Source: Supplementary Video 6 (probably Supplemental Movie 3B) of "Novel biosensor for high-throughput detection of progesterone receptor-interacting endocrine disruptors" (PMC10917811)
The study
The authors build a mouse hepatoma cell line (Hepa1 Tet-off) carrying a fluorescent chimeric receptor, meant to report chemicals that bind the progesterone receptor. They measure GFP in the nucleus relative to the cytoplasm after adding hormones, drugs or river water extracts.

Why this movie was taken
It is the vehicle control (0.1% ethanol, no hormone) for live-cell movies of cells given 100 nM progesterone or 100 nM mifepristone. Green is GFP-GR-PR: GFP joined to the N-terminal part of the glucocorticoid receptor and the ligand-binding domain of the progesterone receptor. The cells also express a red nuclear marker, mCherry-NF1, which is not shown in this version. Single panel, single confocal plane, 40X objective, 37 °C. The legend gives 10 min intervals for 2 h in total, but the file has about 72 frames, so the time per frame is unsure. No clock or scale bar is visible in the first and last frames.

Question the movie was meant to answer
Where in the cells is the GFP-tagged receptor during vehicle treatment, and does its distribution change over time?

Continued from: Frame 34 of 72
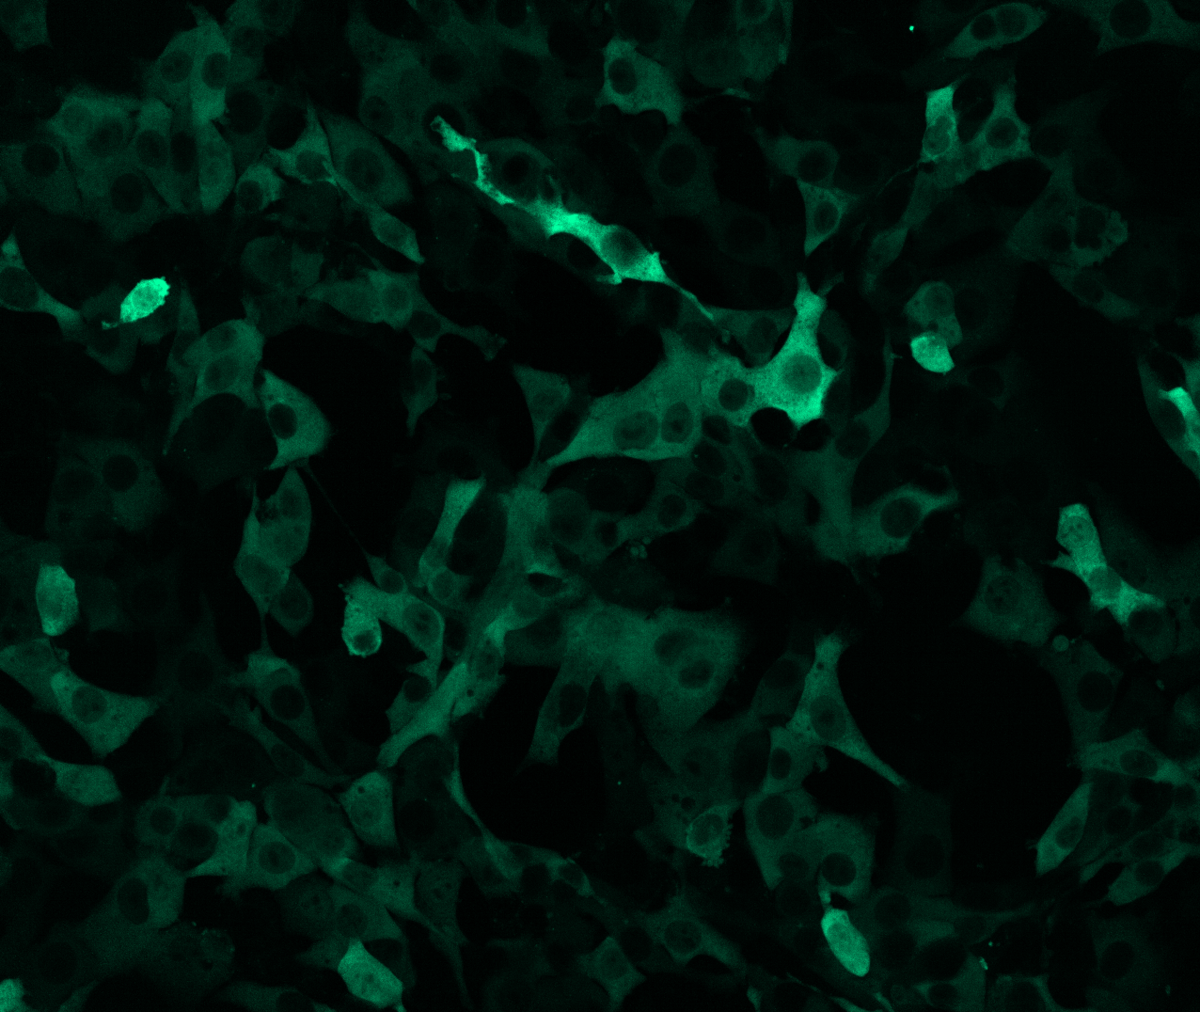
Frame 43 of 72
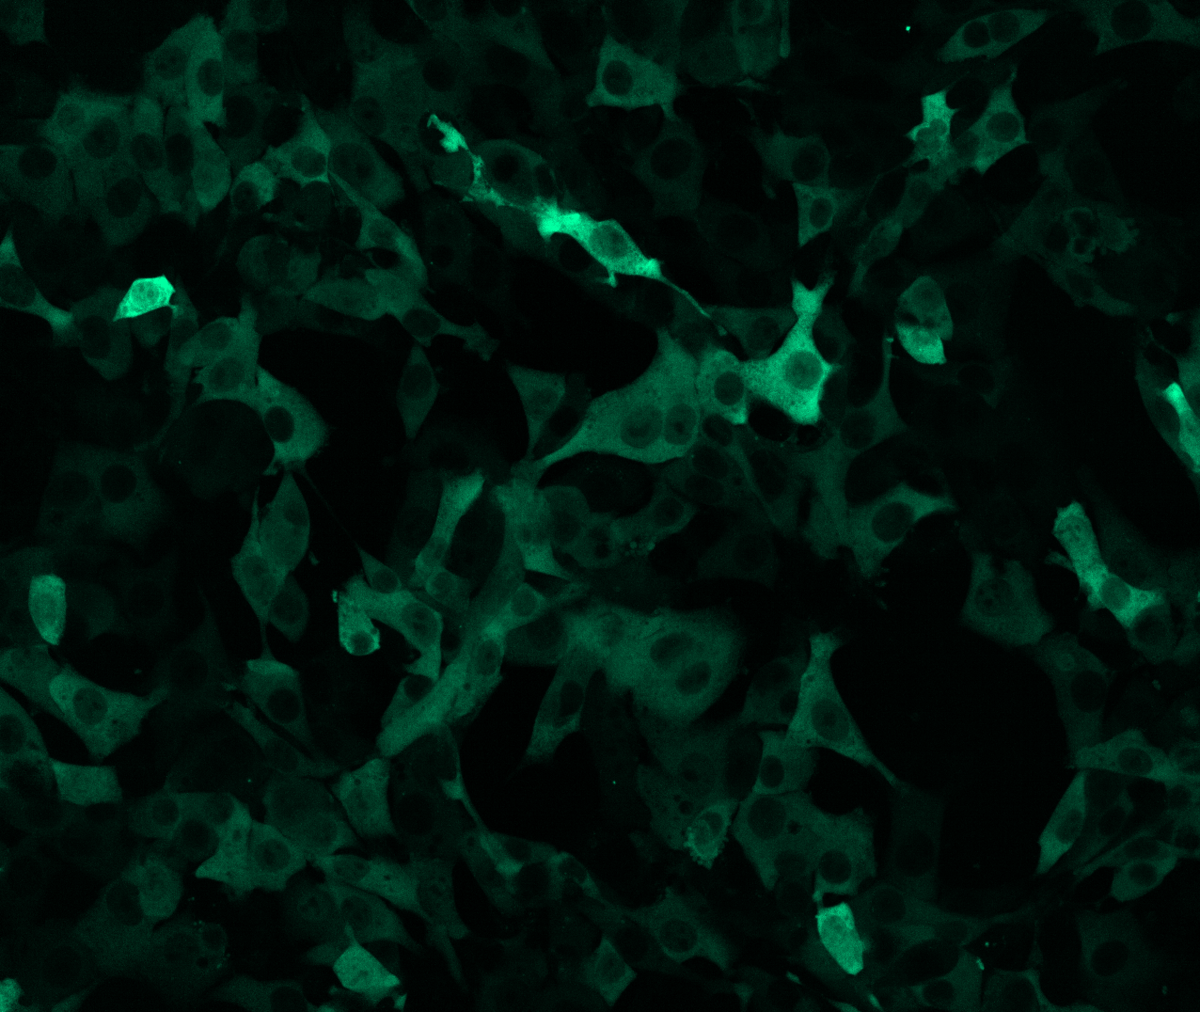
The receptor stays mainly cytoplasmic without hormone: the brightest spread cell, the binucleate-looking cell and dimmer neighbours keep darker nuclei past the midpoint of the recording. The small bright cell near the left edge becomes angular again, and its nucleus stays at roughly three quarters of the cytoplasmic GFP, with no sign of receptor accumulating there.

The brightest cell's forked arm fills out: the dimmer prong brightens and widens early in the interval until the two match, and the stalk below them narrows to a neck. Cytoplasm flowing into a prong that has kept its adhesion would do this, so the arm is remodelling rather than simply withdrawing. The long, thin cell's upper process thins further into a faint strand between its bright tip and the cell body, consistent with continued retraction from an anchored end.

The compact bright cell to the right of the brightest one lengthens and dims slightly, while the dim cell above it appears to run into it. Each has its own nucleus in the companion nuclear-marker view, so these are probably two cells overlapping in the confocal plane. As it spreads, the bright cell's nuclear GFP falls from nearly even to about 0.8 of the cytoplasmic level, the opposite of import.

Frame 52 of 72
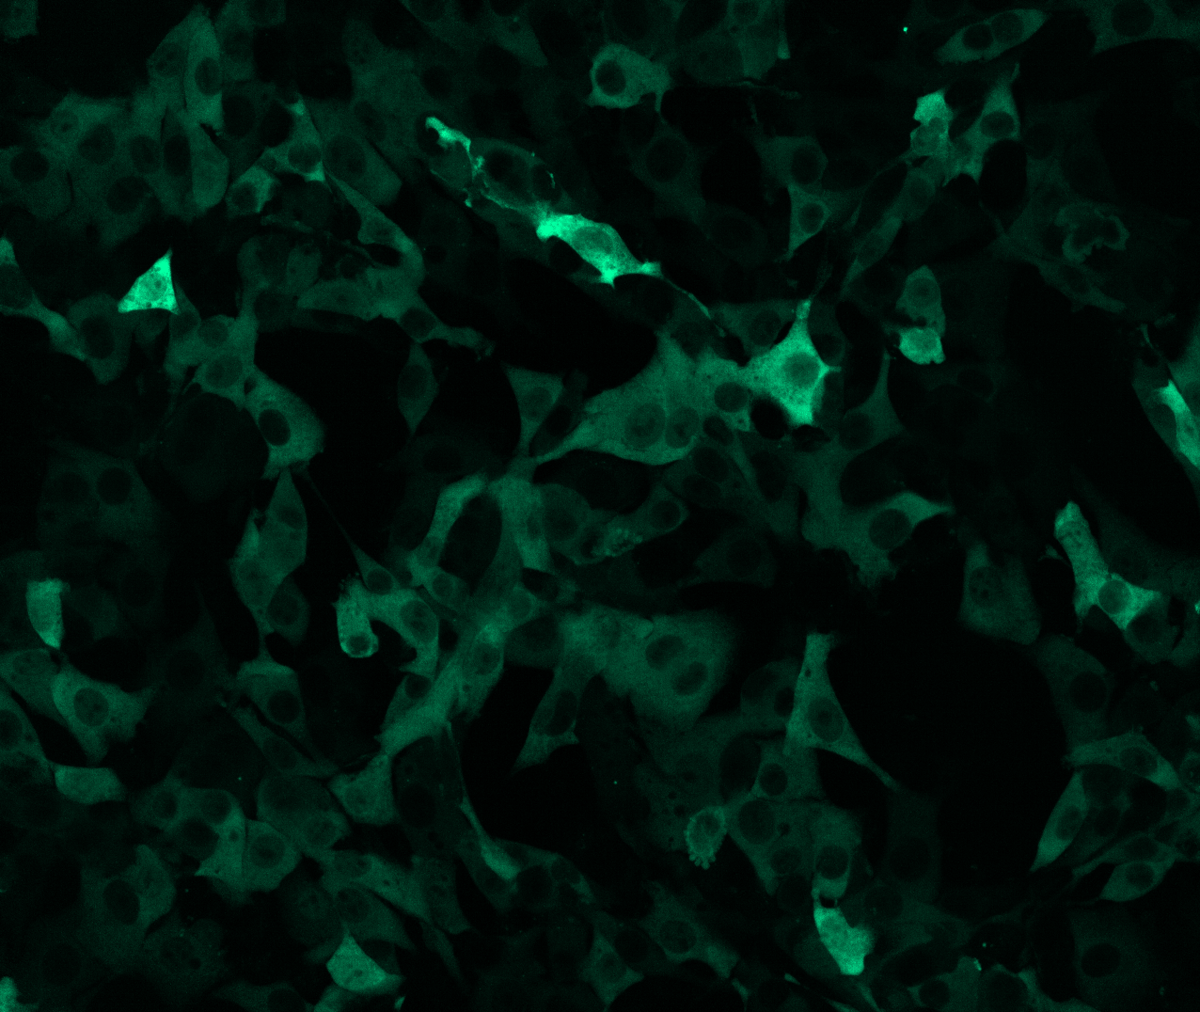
The receptor still rests mainly in the cytoplasm without hormone: the binucleate-looking cell, the cell with a large nucleus near the top and many dim cells keep dark nuclei. In the long, thin bright cell the nucleus becomes slightly harder to tell from the cytoplasm late in the interval, rising from about 0.56 to 0.61 of cytoplasmic GFP. Because its neighbours show no such change, compaction or a shift in the confocal plane is likelier than import.

The brightest spread cell loses its forked tip rather abruptly midway through. Both prongs pinch off to faint remnants within about three frames, and the arm shortens to a stub that then tapers, as if the prongs lost their adhesions and cortical tension drew cytoplasm back into the body. The small left-hand cell spreads into a triangle.

To the right of the brightest cell, the bright cell and the dimmer one above it draw apart again. Their unequal GFP persists through the contact, as expected of two separate cells, since soluble receptor would mix within one. Lower in the field, beside a dim central cell, a cluster of bright beads that was visible earlier spreads into a rough, beaded patch, which could be blebs of a cell coming into the plane.

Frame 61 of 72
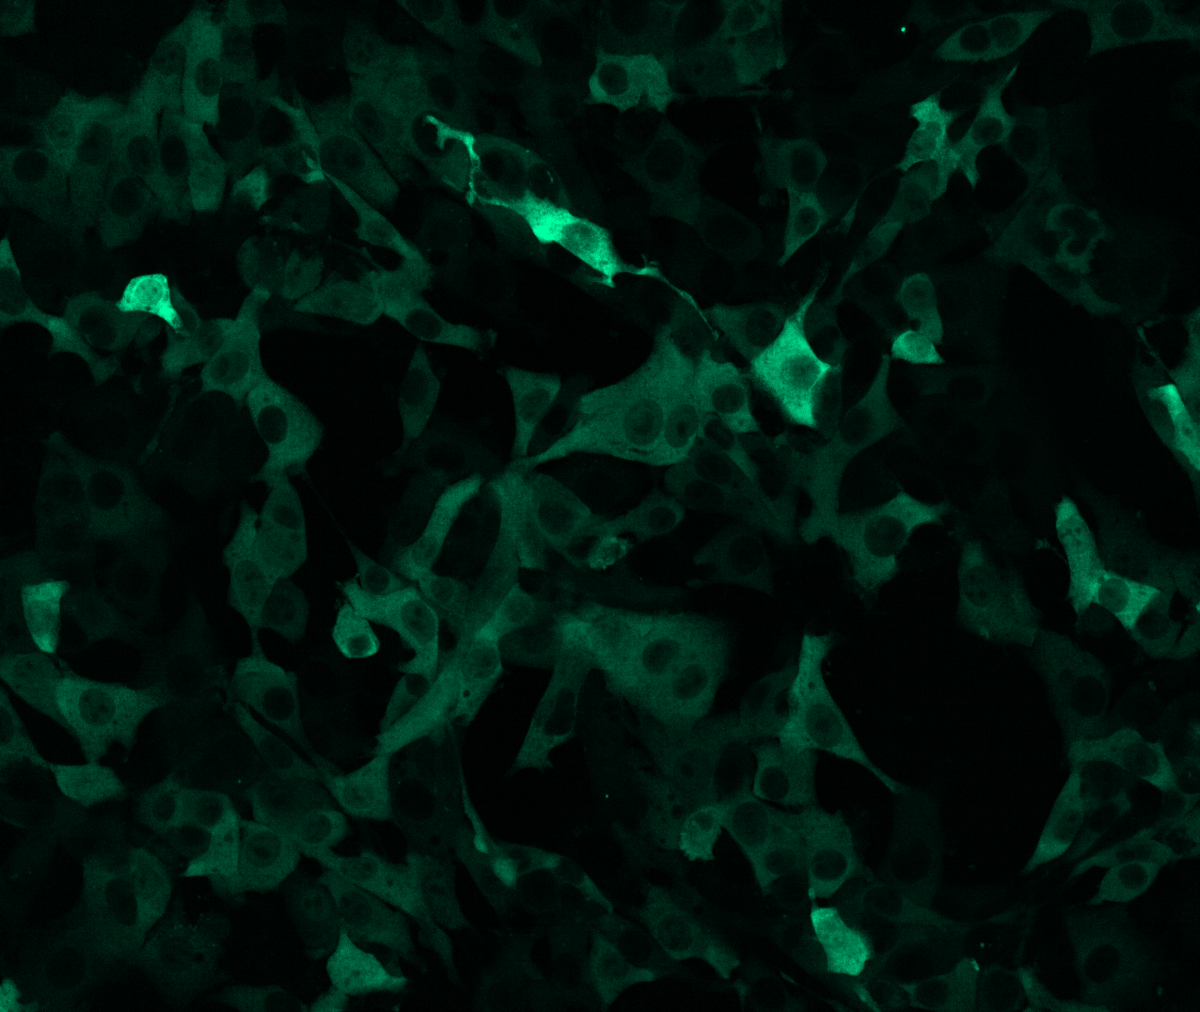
The unliganded receptor is still mainly cytoplasmic, and the one doubtful cell now supports this. In the long, thin bright cell the nucleus becomes a more distinct darker oval again, back to about 0.54 of cytoplasmic GFP, while bright cytoplasm gathers beside it toward the ragged upper process. Its earlier blurring was therefore reversible, as expected from changing cell thickness or focal position rather than lasting import. The brightest spread cell, the binucleate-looking cell and dimmer neighbours keep darker nuclei too.

The brightest spread cell lets go of its neighbour: the broad side that reached toward the binucleate-looking cell draws in midway through the interval, a dark gap opens between them and the cell becomes diamond-shaped. Contraction after that contact weakens would do this, while its upper arm tapers further into a fine strand. The small left-hand cell gradually loses its triangular peak, then rounds up around a visible nucleus, leaving a short foot on one side. The bright lower-right cell keeps its short process and swells along one flank, probably a broad protrusion. The beaded patch near the centre resolves into a small cell, bleb-covered around a darker interior that holds a nucleus in the companion nuclear-marker view. It could be a rounded or dying cell entering the plane. Many neighbours barely change, so the vehicle still shows no common effect on shape or receptor location.

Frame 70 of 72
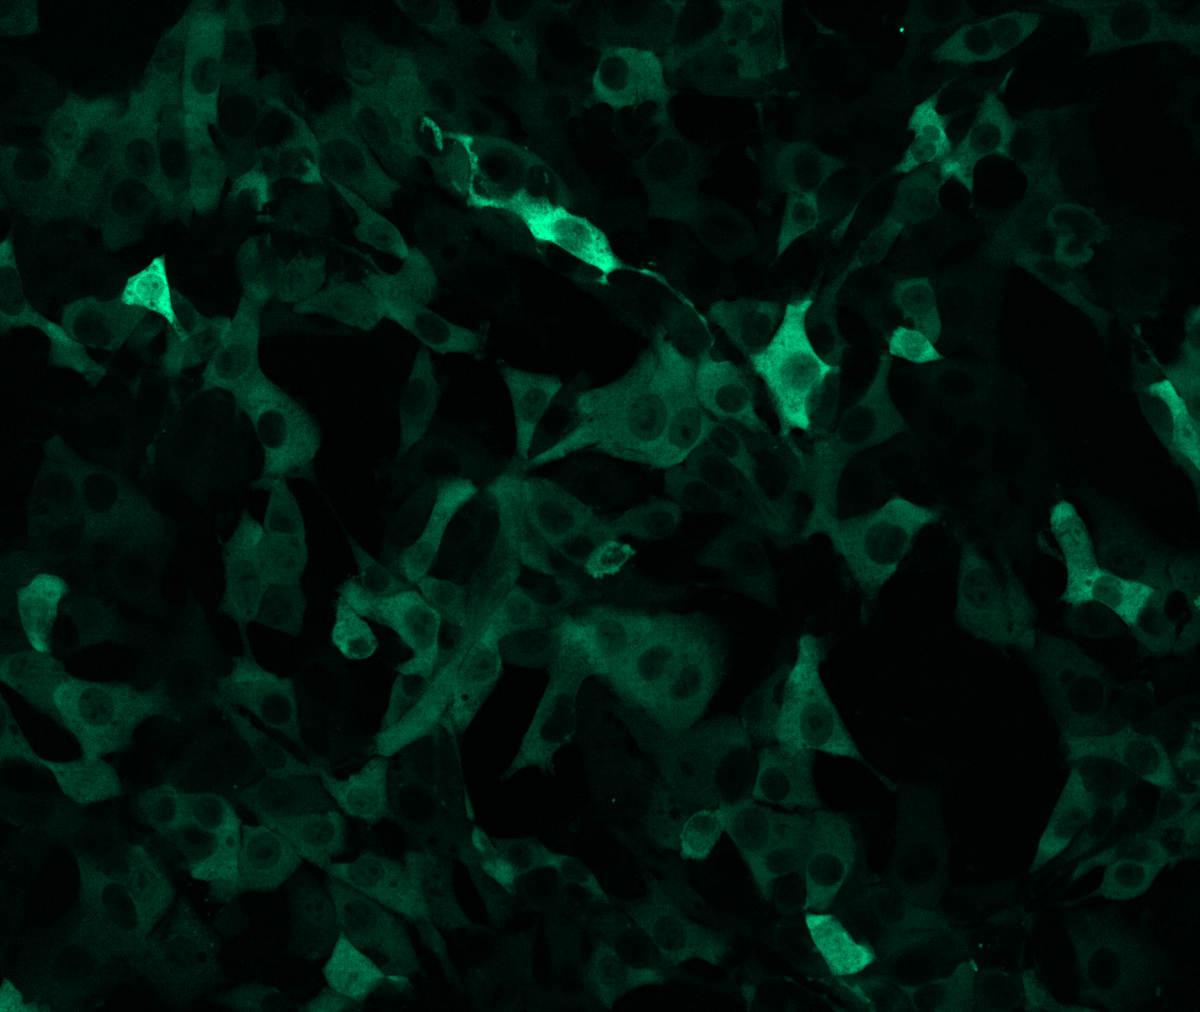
The unliganded receptor is still almost where it began, mainly in the cytoplasm. The brightest spread cell, its binucleate-looking neighbour, the long, thin bright cell and many dim cells have darker nuclei. Measured against the nuclear marker in the companion view of this field, the typical cell's nuclear GFP is about 0.45 of its cytoplasmic level, the same as at the start, so vehicle gives a stable baseline.

Cell edges keep remodelling. The small left-hand cell stays compact at first, then raises a sharp peak and thins its foot into a tail, so its rounding was again temporary. Its nucleus, with darker spots that are probably nucleoli, remains visible at about three quarters of the cytoplasmic GFP, so this cell too holds its ratio while it moves. The brightest spread cell's fine strand gives way to a broader, blunt-tipped arm, consistent with renewed protrusion or cytoplasm flowing back into it, and the gap on its other side stays open. The small bleb-covered cell near the centre brightens, and still keeps a darker nucleus.

Beside the left-hand gap, a round bright cell next to a dimmer one carries a fringed border that ruffles, then smooths into a lobe late in the interval, probably through actin-driven protrusion followed by retraction. Even this active cell keeps a darker nucleus.

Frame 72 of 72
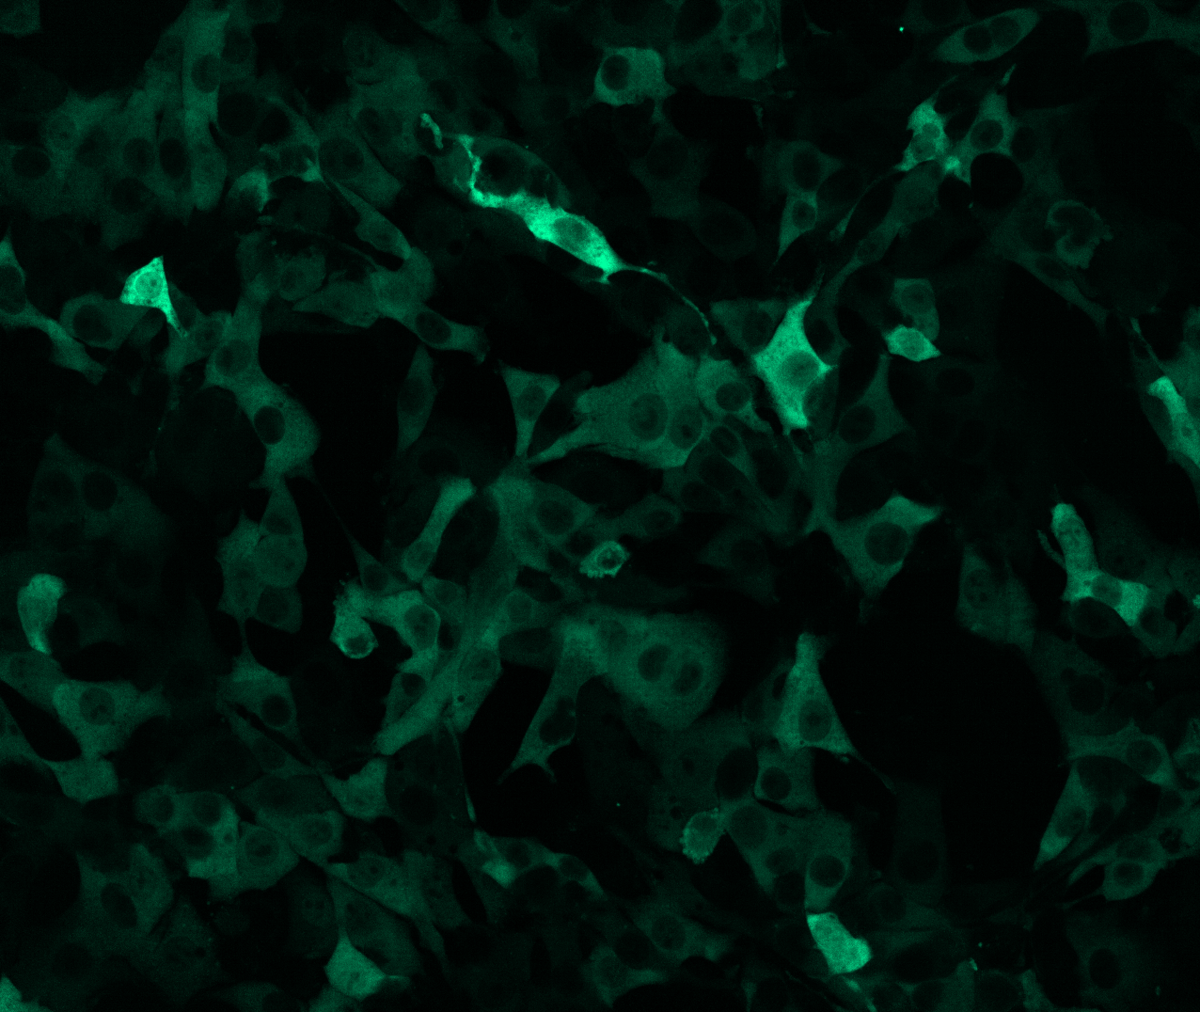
The unliganded receptor stays in the cytoplasm to the end. The brightest spread cell, the long, thin bright cell, the binucleate-looking cell and many dim cells still have darker nuclei. Across the movie no shared import has emerged. In the paper's progesterone movie, nuclear GFP rises from about half to about five times the cytoplasmic level over the same number of frames, so that gain cannot be put down to vehicle or imaging alone. The movie cannot say whether chaperone tethering or balanced shuttling maintains the resting state.

Motility continues only at cell edges. The round bright cell beside the left-hand gap puts out a few small points where it had just smoothed, as expected if actin protrusions repeatedly form and collapse. The small bleb-covered cell near the centre becomes a rounder, brighter rim around its dark nucleus, so even here the receptor is held out. The small left-hand cell keeps its tail, and its nucleus is still visible and dimmer than its cytoplasm.

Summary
GFP-GR-PR is a hormone sensor that should enter the nucleus when a ligand binds its progesterone receptor domain. In other work, unliganded glucocorticoid receptor sits in the cytoplasm with heat-shock proteins and immunophilins [PMC3515810], and the glucocorticoid receptor portion here probably favours the same rest. These cells receive only ethanol, and the receptor stays mainly cytoplasmic from frame 1 to frame 72. Nuclei remain darker than cytoplasm but not empty, so some receptor is probably inside, perhaps through shuttling.

The cells keep moving meanwhile. The brightest spread cell narrows its arm to a stalk by frame 25, has forked its tip by 30, loses the fork between 46 and 49, pulls away from its neighbour by 61 and broadens the arm again by 70. The long, thin cell draws cytoplasm toward its nucleus from about frame 25, leaving thin strands. The small left-hand cell repeatedly rounds and spreads. Two strongly expressing cells come into view, one to the right of the brightest cell (frames 16 to 31) and a bleb-covered one near the centre (frames 43 to 61). Actin, contraction and adhesion probably drive most of these changes, without shared import.

Clock time is uncertain: 72 frames could mean about 1.7 min each over 2 h, or 12 h at 10 min. About 2 h is likelier. The number of nuclei in focus rises by only about 5%, little for 12 h of growth. In the progesterone movie nuclear GFP overtakes cytoplasmic GFP by about frames 11 to 13, which at 1.7 min per frame fits the 30 min reported for accumulation of GFP-tagged glucocorticoid receptor [PMC3515810].

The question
The receptor is mainly cytoplasmic, and vehicle produces no shared change in its distribution. The companion movie of this same field supplies the mCherry-NF1 nuclei. Measured against them, the median nuclear-to-cytoplasmic GFP ratio in about 235 cells is 0.45 at the start and end and stays within 0.44 to 0.46. The same measurement finds a rise from 0.49 to 5.2 with progesterone and from 0.46 to 1.2 with mifepristone, so it would have caught import here. Individual cells wander: the brightest cell drifts from 0.45 to 0.53, and the long, thin cell falls from about 0.7 to 0.5 as overlying cytoplasm moves off its nucleus, rises to 0.61 near frame 52 and returns to 0.51. The small left-hand cell stays near 0.75 throughout. The single-plane ratio includes out-of-focus cytoplasm, and the mechanism of retention cannot be read from localisation alone.

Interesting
First, nuclear exclusion differs between cells. Compact bright cells hold ratios near 0.75 to 0.85, while the brightest spread cell sits near 0.5, so expression alone is a poor explanation. Thickness is likelier than limiting chaperones (moderate confidence). The cell that emerges to the right of the brightest one supports this, its ratio falling from about 0.9 to 0.7 as it spreads. Z-stacks and ratios plotted against expression would test it.

Second, a thin, straight strand spans the left-hand gap between two cells from frame 1 and is still visible at 72. It could be a tunnelling nanotube or a retraction fibre. I am confident of the strand but not its identity. Actin and membrane labelling, with photoactivated GFP to test transfer, would separate these.

Third, at least two cells appear to hold two nuclei throughout. In the larger one below the centre, the nuclear marker shows indented nuclei and a small satellite body like a micronucleus, which favours faulty division over fusion. Two overlapping cells remain possible. Both nuclei exclude receptor, as a shared cytoplasm would predict. Membrane and DNA staining would confirm binucleation, and longer lineage tracking would show its origin.

